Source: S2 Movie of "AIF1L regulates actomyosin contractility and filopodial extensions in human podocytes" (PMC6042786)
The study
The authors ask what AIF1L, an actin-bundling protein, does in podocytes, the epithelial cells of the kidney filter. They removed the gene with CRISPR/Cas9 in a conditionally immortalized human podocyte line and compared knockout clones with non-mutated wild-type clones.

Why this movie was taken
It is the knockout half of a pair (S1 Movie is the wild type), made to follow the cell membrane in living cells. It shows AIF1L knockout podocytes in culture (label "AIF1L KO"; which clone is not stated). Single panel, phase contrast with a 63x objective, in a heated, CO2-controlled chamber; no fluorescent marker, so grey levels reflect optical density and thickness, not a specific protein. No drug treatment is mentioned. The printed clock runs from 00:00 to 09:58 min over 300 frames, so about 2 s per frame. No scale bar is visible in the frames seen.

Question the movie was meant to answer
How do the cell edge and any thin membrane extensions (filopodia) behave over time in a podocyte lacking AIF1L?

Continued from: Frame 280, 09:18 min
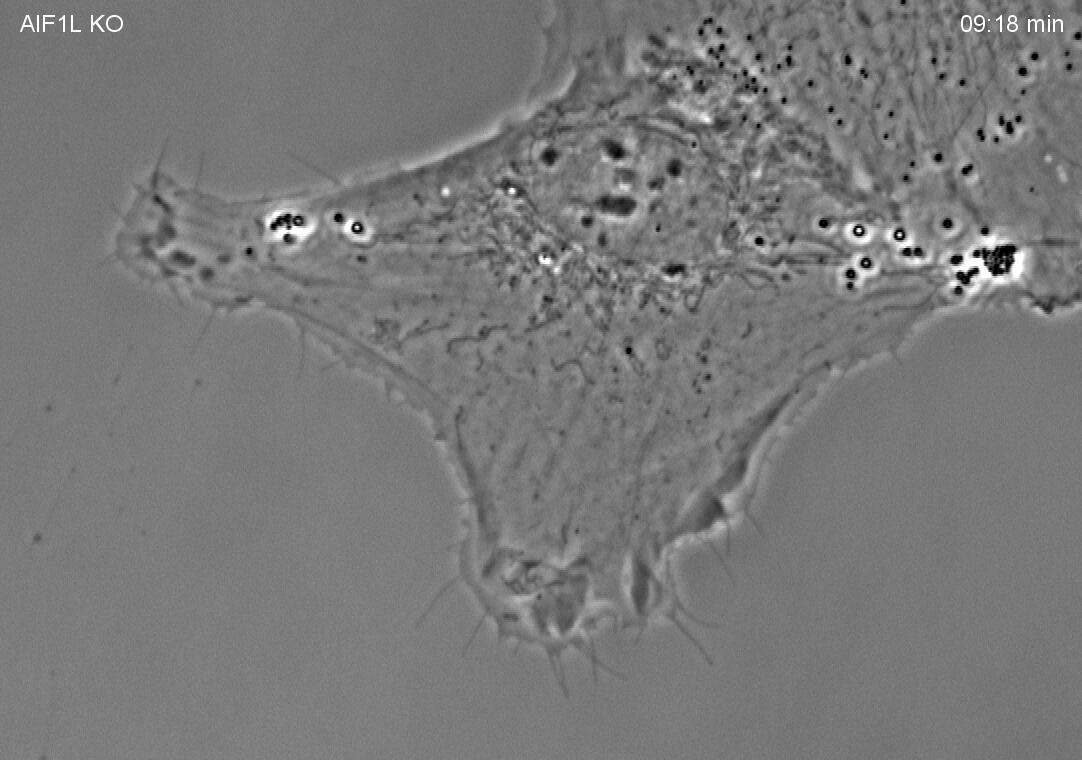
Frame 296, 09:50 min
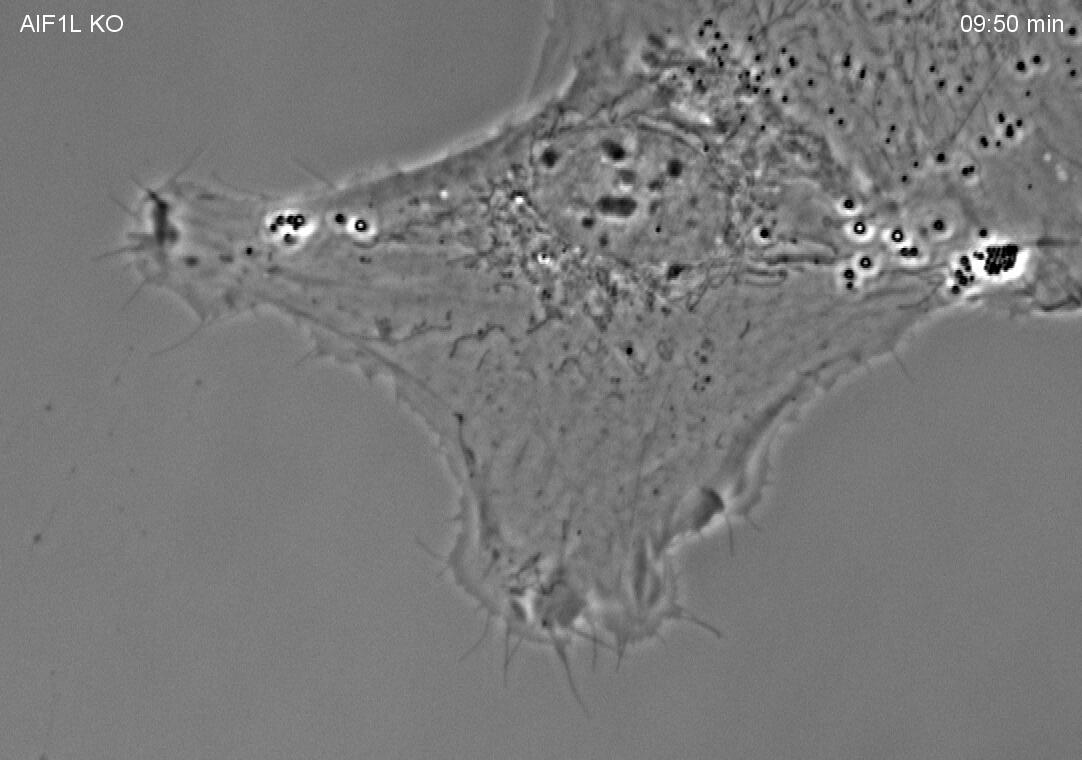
The podocyte is folding its arm-tip sheet again while the lower lobe keeps spreading, so without AIF1L its edge stays in rapid turnover to almost the end of the recording. At the arm tip, the scattered patches give way to a dense upright ridge from about 09:40, as the margin draws in and spikes stand out; probably actin flow gathers the sheet around stiffer bundles.

At the lobe's neighbour-facing corner, flat membrane fills in beside the upright blade, and a long shaft now points nearly sideways. The lobe-tip filopodium gradually reaches farther from a broader base, consistent with bundle growth alongside branched actin. On the border toward the neighbour, a spike lengthens steadily to about twice its length between 09:22 and 09:50, a second case of gradual growth.

The dense body that ran toward the nucleus pauses, then returns beside a companion between about 09:40 and 09:44, supporting two-way motor transport. This cell can form and move filopodia without AIF1L; whether their number, length or lifetime is abnormal needs the wild-type movie.

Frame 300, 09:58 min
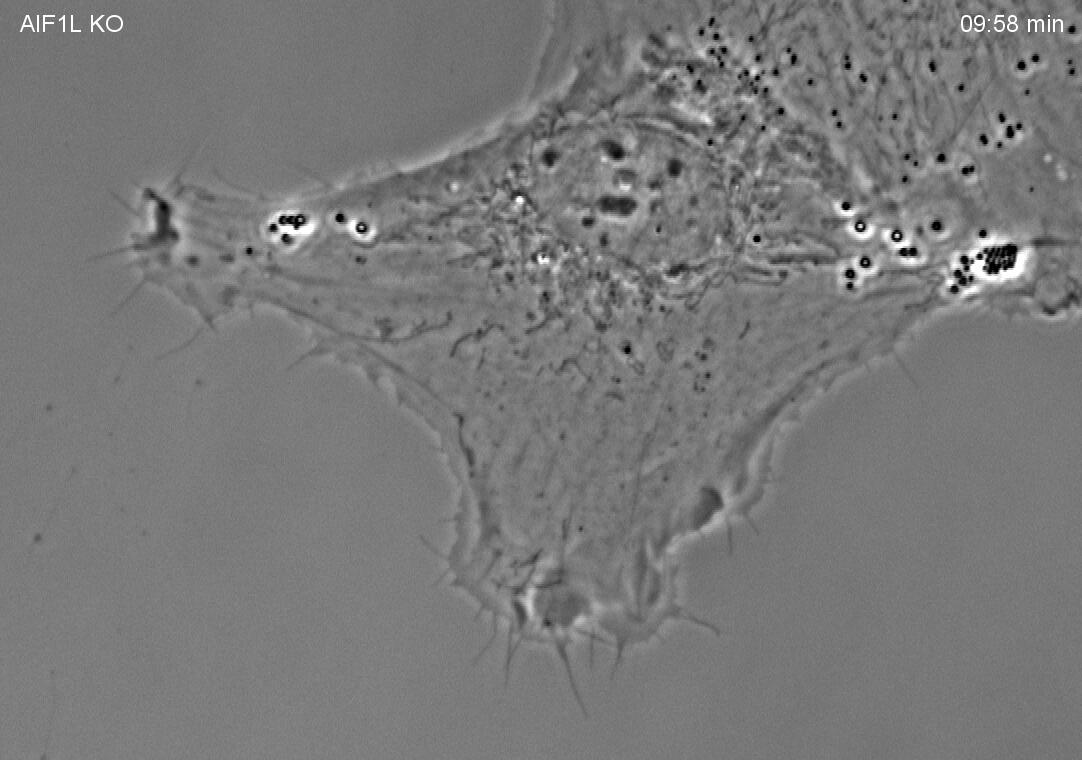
The podocyte ends the recording with its anchored outline intact and its thin edge still being remodelled, though 8 s allows only small changes. At the lobe's far corner, the smooth rim narrows and becomes ragged as short spikes stand out. The sheet there is probably withdrawing around stiffer actin bundles, as it has before. A slanted filopodium nearby swings steeper, while the longest one at the lobe tip keeps its length, so reorientation is faster than growth here. The arm tip's upright ridge becomes more compact, consistent with a ruffle still being gathered inward.

Inside, the tiny bright body resumes moving toward the nucleus after its near stall, and a dense body on the neighbour-facing side creeps the same way, fitting intermittent motor transport.

Across ten minutes, this cell without AIF1L repeatedly spreads and folds sheet while forming, swinging and sometimes lengthening filopodia. AIF1L is therefore not strictly required for these behaviours; whether it tunes their number, length or persistence needs counts across many cells against wild type.

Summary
This podocyte without AIF1L keeps its outline between anchored corners while its thin margin turns over within tens of seconds. Branched actin probably pushes sheet outward, actin flow folds it back as ruffles, and parallel bundles support filopodia; none of these is labelled. The long filopodia at the arm and near the neighbour swing by 00:30. At the lobe's neighbour-facing corner, sheet spreads by 03:38, crumples by 04:16 and withdraws by 04:52; a filopodium rooted there lengthens from 03:46 to about 04:26 and outlasts the sheet. The arm-tip sheet gathers into a star-shaped knot by 05:22, reopens by 05:56 and folds again by 09:50. One flank filopodium lengthens about fourfold from 04:58 to 05:58, and several on the arm's upper border rise together from about 07:00. Narrow veils advance outside the concave border from 07:56 to 08:24 with little change in its overall curve. Inside, dense bodies run, stall and sometimes reverse, probably on microtubule motors, around a nearly stationary nucleus. At 09:58 the cell is still spread and still remodelling.

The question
In this podocyte the edge repeatedly spreads, ruffles and withdraws locally, with no net collapse or sustained advance (00:00 against 09:58). Filopodia remain throughout, concentrated at the arm tip and lower lobe. They pivot and cross, so many are free-ended (00:30, 05:56). Some lengthen gradually (03:46–04:26, 04:58–05:58, 07:00–07:26, 09:22–09:50), and they can outlast neighbouring sheet (04:16–05:22). AIF1L is therefore not strictly required to form, extend or move them. The companion wild-type movie shows a cell with a broad, outwardly curved margin, a narrow rim that ruffles along its length, and few, mostly short spikes. In sampled frames, extensions reaching well past the edge were roughly four times as frequent per edge length in the knockout cell. That suggests AIF1L loss favours long filopodia and an indented outline, but it is one cell of each, with different shapes, so it cannot be taken as a genotype effect. Some abrupt appearances and losses may be focus changes, so lifetimes are uncertain.

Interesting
1. Filopodia at the lobe corner persist while the sheet between them withdraws (04:16–05:22), and one lengthened while the rim beside it had stalled. Bundles may be anchored deeper or turn over more slowly than branched actin. The persistence is fairly clear, its cause a guess. Image labelled actin and fascin in wild-type, knockout and AIF1L-rescued cells, with Arp2/3 inhibition.

2. Sheet folds and refills repeatedly at the same free ends, while the concave borders change less; the wild-type cell instead ruffles along one continuous margin. Adhesions and contractile arcs may divide the knockout edge into zones, and AIF1L may affect that tension. I am confident of the local pattern, not of any regular rhythm or of the cause. Kymographs with paxillin and myosin II markers, then blebbistatin, in both genotypes would test this.

3. Dense bodies leave the arm's cluster, stall and sometimes return (07:26, 08:24), suggesting opposing kinesin and dynein activity. Reversal is clear; organelle identity and any link to AIF1L are unknown. Lysosome and lipid dyes, tracking in both genotypes, and nocodazole or dynein inhibition would separate these possibilities.

